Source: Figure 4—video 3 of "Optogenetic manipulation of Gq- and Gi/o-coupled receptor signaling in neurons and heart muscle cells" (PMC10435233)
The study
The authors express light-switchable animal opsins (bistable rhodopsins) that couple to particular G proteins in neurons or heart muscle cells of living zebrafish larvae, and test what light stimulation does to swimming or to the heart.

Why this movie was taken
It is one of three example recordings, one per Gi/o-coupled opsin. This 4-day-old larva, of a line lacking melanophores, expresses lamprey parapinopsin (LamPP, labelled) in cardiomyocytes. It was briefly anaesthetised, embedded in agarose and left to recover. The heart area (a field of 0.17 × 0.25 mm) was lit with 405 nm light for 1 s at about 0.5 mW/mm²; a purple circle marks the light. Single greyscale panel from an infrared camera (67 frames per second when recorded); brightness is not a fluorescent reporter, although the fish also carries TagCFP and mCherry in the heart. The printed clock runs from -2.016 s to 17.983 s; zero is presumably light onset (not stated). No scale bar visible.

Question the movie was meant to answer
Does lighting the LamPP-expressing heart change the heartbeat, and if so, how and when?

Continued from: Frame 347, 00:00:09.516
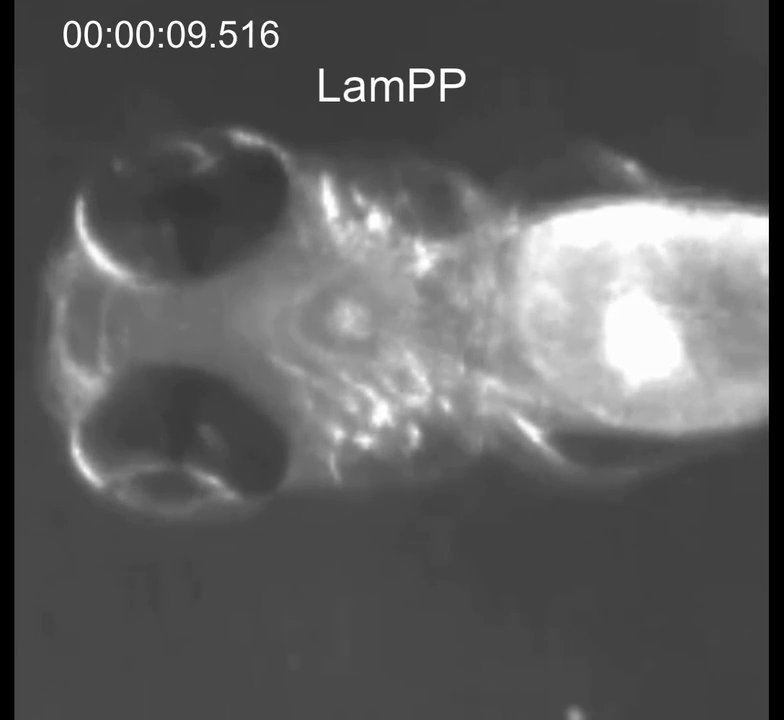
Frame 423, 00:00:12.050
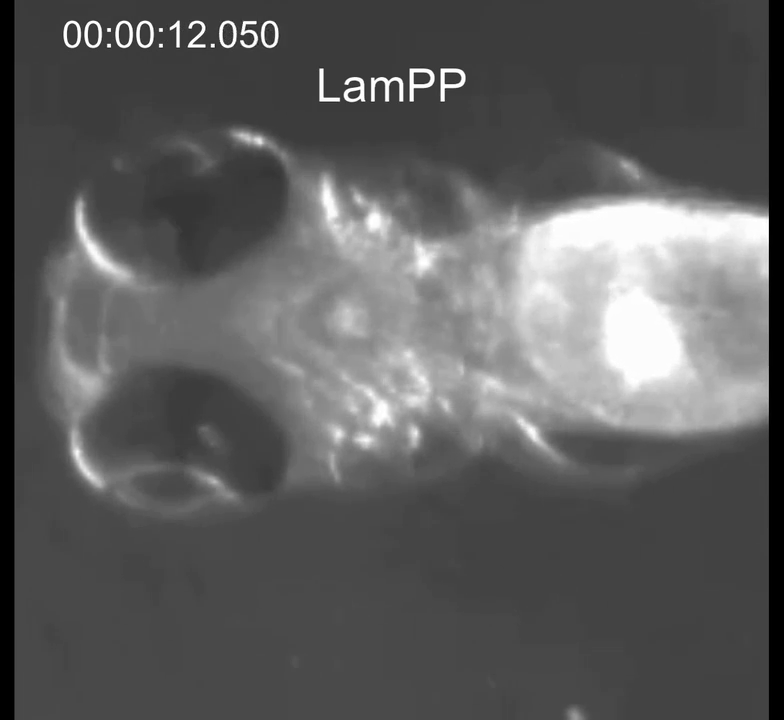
The heart stays arrested about 11 s after the light, with no sign of recovery. The pale patch of cardiac tissue and its dark surround keep the same form from 9.516 to 12.050 s. At the baseline rate of about 4.3 beats per second, roughly 50 beats have now been missed.

The streaky tissue toward the yolk brightens a little more until about 10.4 s, then slowly fades, without pulsation. This weakens the earlier suggestion of weak activity in the inflow region, and fits blood still seeping between slack vessels while nothing is pumping.

So long a silence after one second of light suggests that LamPP's active form is still engaging Gi/o, and that whatever shuts it off, probably receptor kinases and arrestin, has not yet let GIRK current fall far enough for the pacemaker cells to reach threshold. The still picture cannot show whether their membrane potential is already creeping back. The gills and yolk also hold steady, with no twitch.

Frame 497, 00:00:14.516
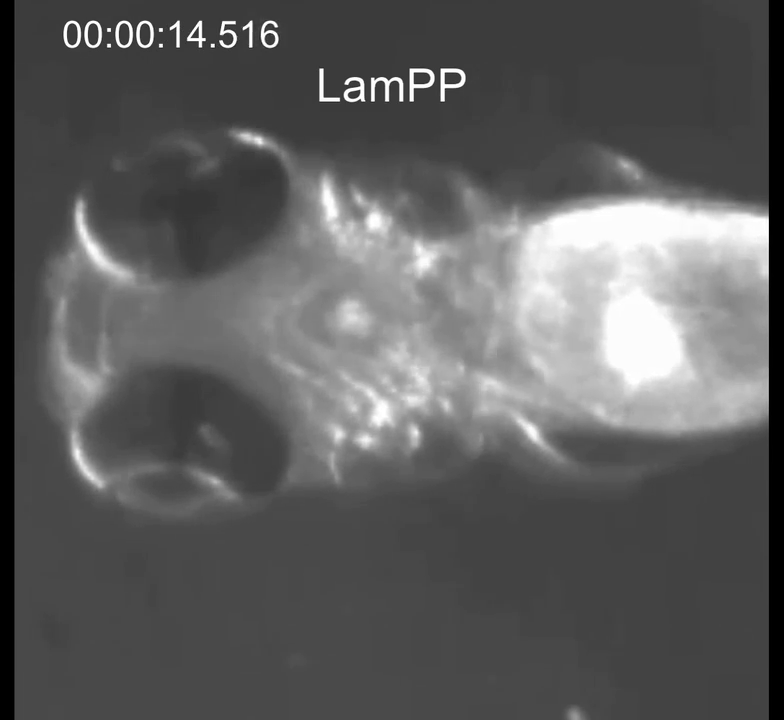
The heart contracts for the first time since the arrest, about 12.8 s after the light went off. At 13.784 s the pale patch of cardiac tissue suddenly fades, by 13.851 s it is almost gone, and by 13.984-14.050 s it has returned, brighter and with a sharper surround. Tissue toward the yolk, where the inflow probably lies, brightens during the same 0.2 s and is darker and rearranged afterwards. The eyes, gill arches and yolk hold their places, so this is a heartbeat rather than a twitch.

It ends about 13.4 s of silence, or nearly 60 beats at the baseline rate. Gi/o signalling has probably waned until enough GIRK channels closed for pacemaker cells to reach threshold once; arrestin binding to LamPP and GTP hydrolysis by Gα could both contribute. The changed inflow region suggests that pooled blood was moved.

The strong darkening beside the patch that accompanied its return in baseline beats is missing. Perhaps only part of the heart contracted, or it contracted weakly. No second beat follows by 14.516 s, so this is an isolated beat, not a restored rhythm.

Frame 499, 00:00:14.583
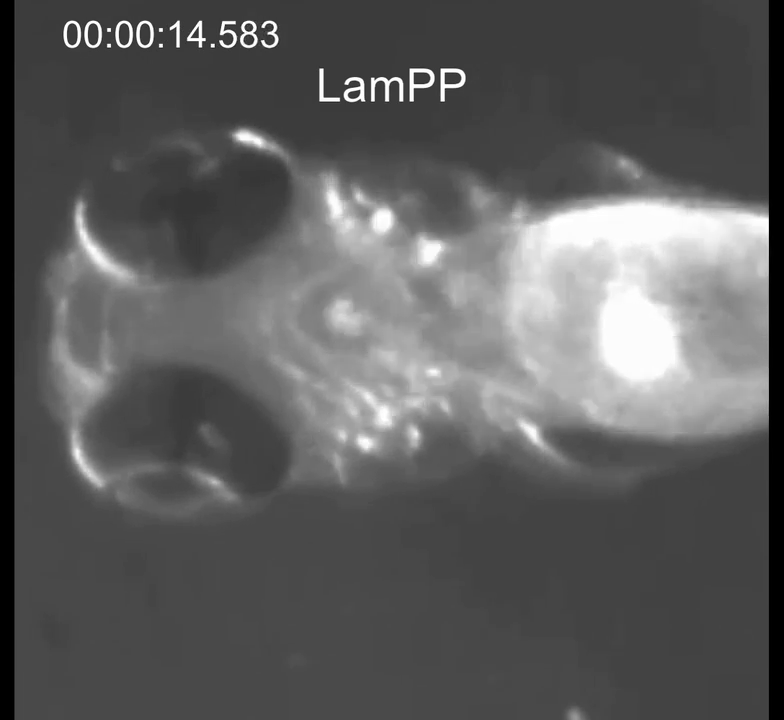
The larva twitches a third time, and the heart shows no separable beat. Within 66 ms the front of the yolk moves toward the head, the gill-arch structures behind one eye shift slightly toward the tail and brighten, and that eye's rim brightens. The tissue between eye and yolk is therefore being shortened, much as at 3.25 and 4.383 s. This again suggests skeletal muscle, perhaps jaw, gill or ventral throat muscles pulling on both ends.

The pale patch of cardiac tissue is carried slightly toward the head and becomes notched but does not fade. Being pushed or tilted could explain it. The heartbeat at 13.78-13.92 s had the opposite signature: the patch faded almost completely while eyes, gills and yolk stayed still. That contrast makes it unlikely that this twitch is itself a heartbeat tugging on its neighbours, although a weak beat hidden beneath the movement cannot be excluded.

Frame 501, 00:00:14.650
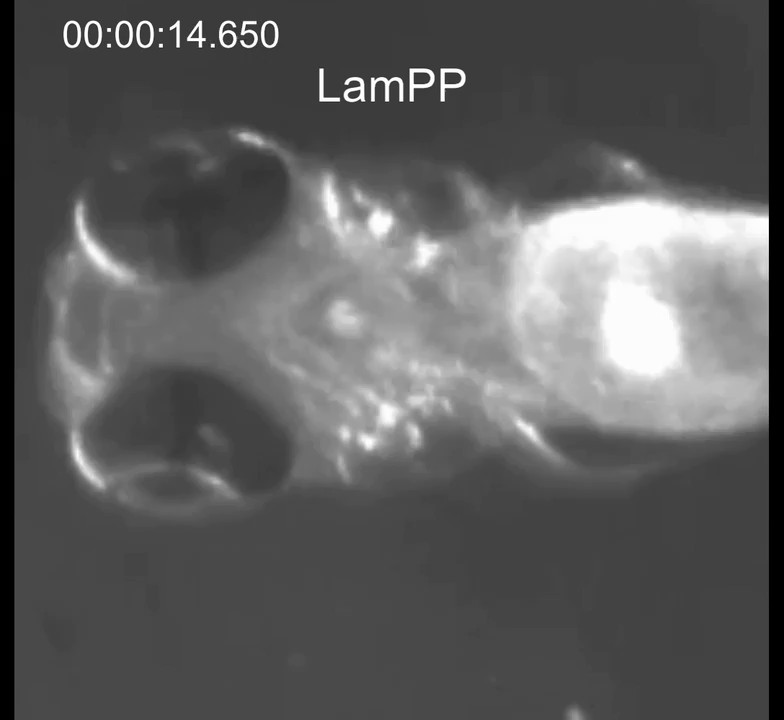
The third twitch begins to reverse, but less cleanly than the first two, and the heart still shows no separable beat. Over these 66 ms the front of the yolk starts to slide back toward the tail and the gill-arch structures behind one eye return toward the head, while that eye's rim dims. The gill-arch structures on the other side now shift toward the tail. The first two twitches had largely reversed within this time. This one lasts longer and passes from one side to the other, so muscles on both sides probably contract in turn, perhaps including trunk muscle.

The pale patch of cardiac tissue stays displaced toward the head and remains bright, without fading, so it is probably still being held by the pull rather than emptying. With only the isolated beat at 13.78-13.92 s behind it, the heart has not resumed a rhythm, and this movement could mask only a weak contraction.

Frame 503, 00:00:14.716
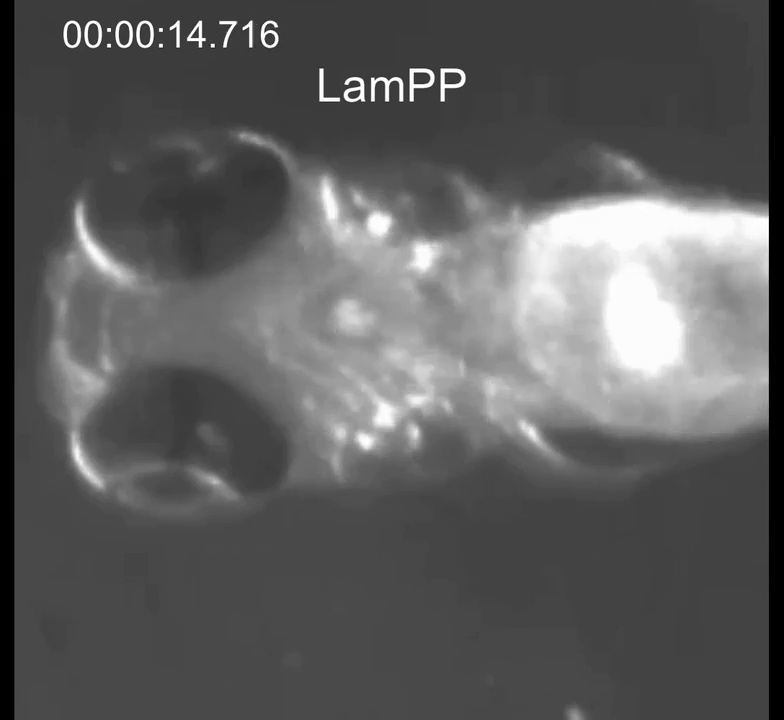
The third twitch now relaxes, and the larva's heart shows no separable beat. The front of the yolk completes most of its slide toward the tail and the bright body within it tilts and changes outline, while the displaced gill-arch structures return toward the head and the eyes stay almost in place. The tissue between gills and yolk therefore lengthens, and the strands beside the heart look more drawn out, as expected if the muscles that pulled the yolk forward are letting go.

The pale patch of cardiac tissue returns tailward with the yolk and becomes slightly broader, brighter and softer-edged. Passive recoil probably explains this, because patch and yolk shift together. A chamber refilling after a weak contraction could also broaden it, so another isolated beat as LamPP's Gi/o signal wanes is not excluded. What the patch does once the yolk is still will be more informative.

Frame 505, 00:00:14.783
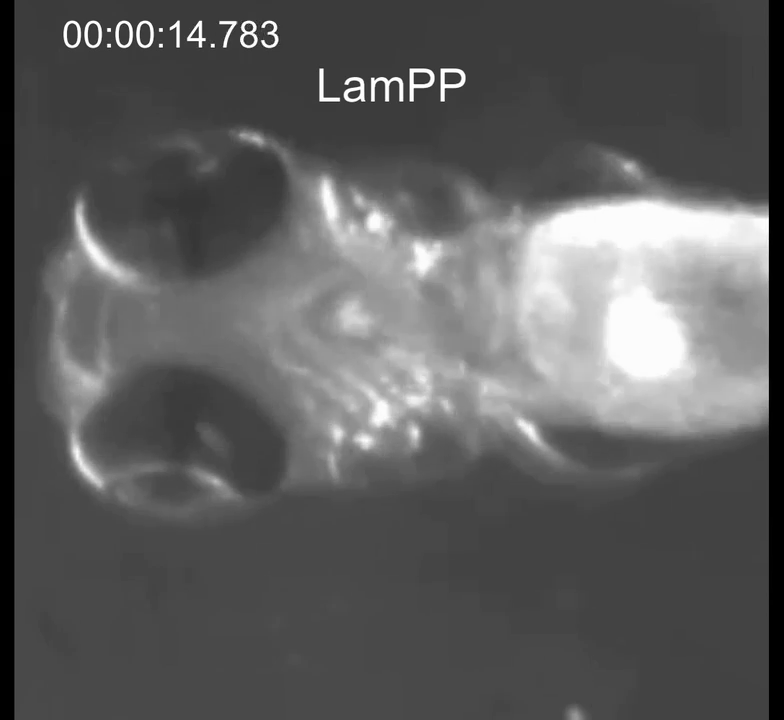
The third twitch is dying away around the heart, while the trunk behind it is still settling. The front of the yolk has almost stopped, but the bright body within it, possibly the swim bladder or gut seen through the yolk, shifts sideways and changes from elongated to rounder. The eyes and pectoral fins hardly move, so the viscera are probably sliding back, or the trunk rolling slightly, as muscle relaxes. This reach into the trunk makes jaw or gill muscles alone a less complete explanation; trunk muscle may also take part.

The pale patch of cardiac tissue stays in place, and its dark surround sharpens again, closer to its arrested form. With the pull easing, passive recoil probably explains this, though a chamber refilling after an isolated beat would look similar. The strands between heart and yolk become clearer, but one change cannot show pulsation, so the beat at 13.78-13.92 s remains the only clear one since the arrest began.

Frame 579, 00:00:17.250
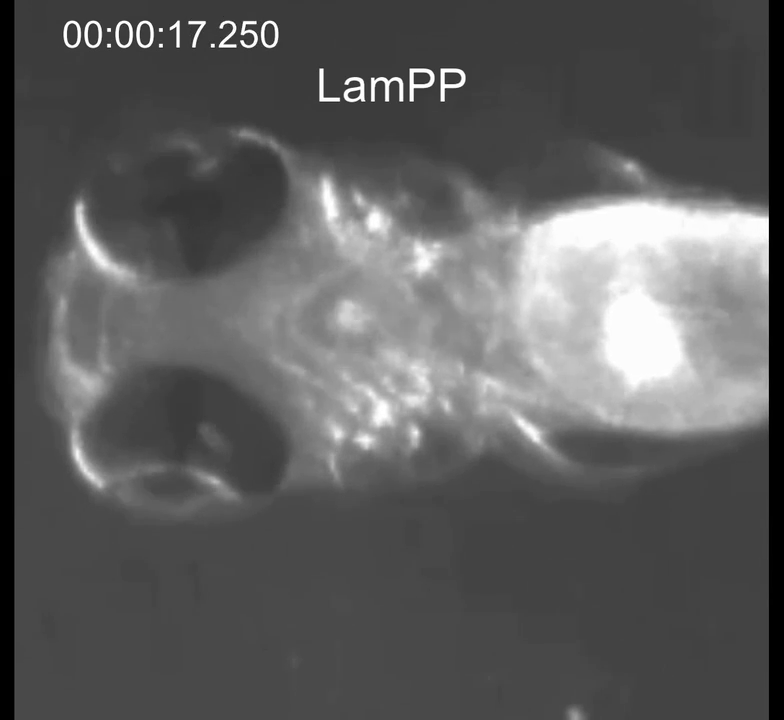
The heart falls silent again for more than three seconds after its isolated beat, so its rhythm is not restored about 16 s after the light went off. Once the third twitch has died away, the pale patch of cardiac tissue keeps its bright centre and dark surround up to 17.184 s. The streaky region toward the yolk, where the inflow probably lies, shows no pulsation either. From the end of that beat near 14.0 s, about 14 beats are missing at the baseline rate. Only at 17.250 s does the patch begin to dim.

The patch becomes slightly smaller, brighter and more sharply ringed, and the bright body within the yolk settles. This slow change fits passive recoil and redistribution of blood in a slack circulation.

LamPP is probably still activating Gi/o, with GIRK current keeping the pacemaker near but mostly below threshold, so that it fires only rarely instead of several times per second.

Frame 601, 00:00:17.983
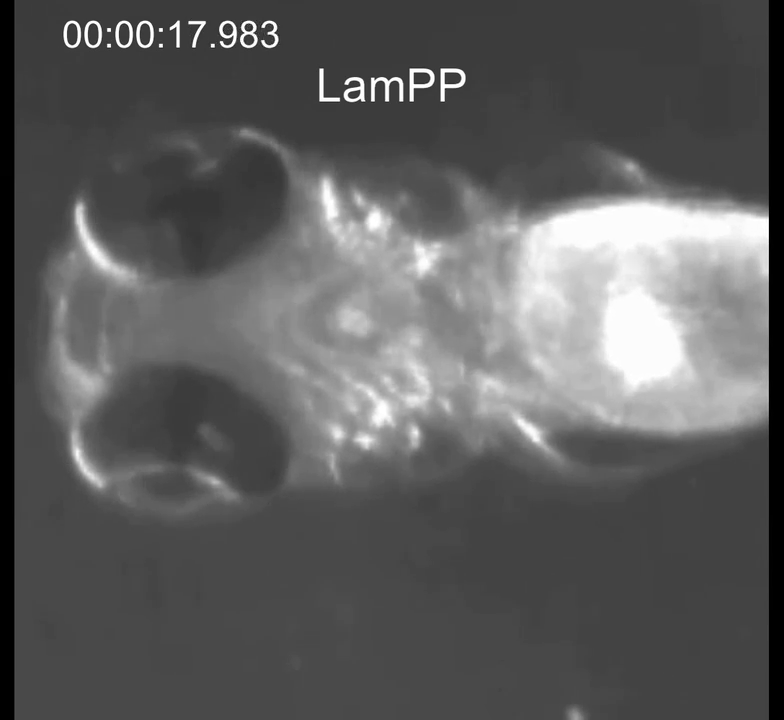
The heart beats a second time, about 16.3 s after the light went off and 3.5 s after its first isolated beat. The pale patch of cardiac tissue, already dimming at 17.250 s, fades almost completely by 17.317-17.383 s, as it did in baseline beats, and by 17.451 s it has returned, elongated with a darker surround. Tissue beside it darkens sharply as the patch returns, then refills over about half a second. The tissue next to the yolk brightens and darkens in the same period, while the gills, eyes and yolk hold their places, so this is a contraction of the heart rather than a twitch.

This two-step sequence resembles a baseline cycle more closely than the beat at 13.78-13.92 s did, which lacked the strong second step. Perhaps excitation now reaches more of the heart, though the chambers cannot be told apart.

The patch then keeps its form from 17.584 to 17.983 s, when the recording ends. Two beats 3.5 s apart, about 0.3 per second against 4.3 before light, suggest that pacemaker cells now reach threshold occasionally. Probably enough LamPP has been shut off and enough GIRK channels have closed for this, but not for a regular rhythm.

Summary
In zebrafish, pacemaker cardiomyocytes drive the heartbeat, and Gi/o signalling slows them by opening GIRK potassium channels and lowering cAMP. LamPP gives light access to that pathway without the vagus nerve. Before light (-2.016 to 0 s), the pale patch of cardiac tissue between gills and yolk faded and returned about 4.3 times per second, so the heart was beating fast and regularly. After light onset it finished one beat, by about 0.32-0.38 s, and then held its form. It stayed that way after the light ended near 1 s, so the signal outlasted its stimulus, probably because LamPP's active form is stable. Skeletal muscle still worked: the larva twitched near 3.25, 4.38 and 14.58 s. The heart stayed silent for about 13.4 s, missing nearly 60 beats. It then beat once at 13.78-13.92 s and again at 17.25-17.45 s, both without body movement, and was still to 17.983 s. Presumably Gi/o signalling had weakened enough for the pacemaker to fire occasionally.

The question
Yes: lighting the LamPP-expressing heart stopped its beat within about 0.3-0.4 s, and regular beating had not returned by 17.983 s. The first isolated beat came about 12.8 s after light-off and the second 3.5 s later, about 0.3 per second against 4.3 before light. The movie answers whether and when the rhythm stopped clearly, but recovery and mechanism only partly. The recording ends before a rhythm returns, and a weak contraction could be hidden in the twitches. One larva without an opsin-negative control cannot exclude a direct effect of violet light, and neither membrane potential, GIRK current nor cAMP is seen. Another recording of the study helps: a LamPP larva treated with BaCl2, which blocks inward-rectifier K⁺ channels, kept beating through 405 nm light that had stopped its heart before treatment (Figure 6, video 2). That argues against simple light damage and for K⁺ channels, although barium is not specific to GIRK.

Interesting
1. The larva twitched three times during and after the arrest, with no twitch in the two-second baseline. This could be a response to failing circulation or spontaneous movement. Slow heartbeats tugging on neighbours are unlikely, because the two clear beats left eyes, gills and yolk still and the twitches did not make the patch fade. Confidence in the movements is high; in a link to arrest, low. Longer baselines and larvae without opsin would test this.

2. The first beat, at 13.78-13.92 s, lacked the strong darkening beside the patch that accompanied its return in baseline beats and in the beat at 17.25-17.45 s. The first contraction may have been weak or may have failed to spread from one chamber to the next, as Gi/o signalling also slows conduction. Confidence in both beats is high; in incomplete conduction, low. Longer recordings with chamber-resolved voltage imaging, GIRK block, and longer-wavelength light to switch LamPP off would test this.

3. During arrest, the patch slowly brightened and rounded by 3.183 s, and tissue toward the yolk became streakier until about 10.4 s. Part of that tissue brightened with each isolated beat, and the region was left darker or rearranged. Blood may be pooling in slack chambers and veins, and then being moved by each beat. Confidence is low, because scatter and twitches also alter the tissue. Labelled erythrocytes and chamber-volume imaging would test it.

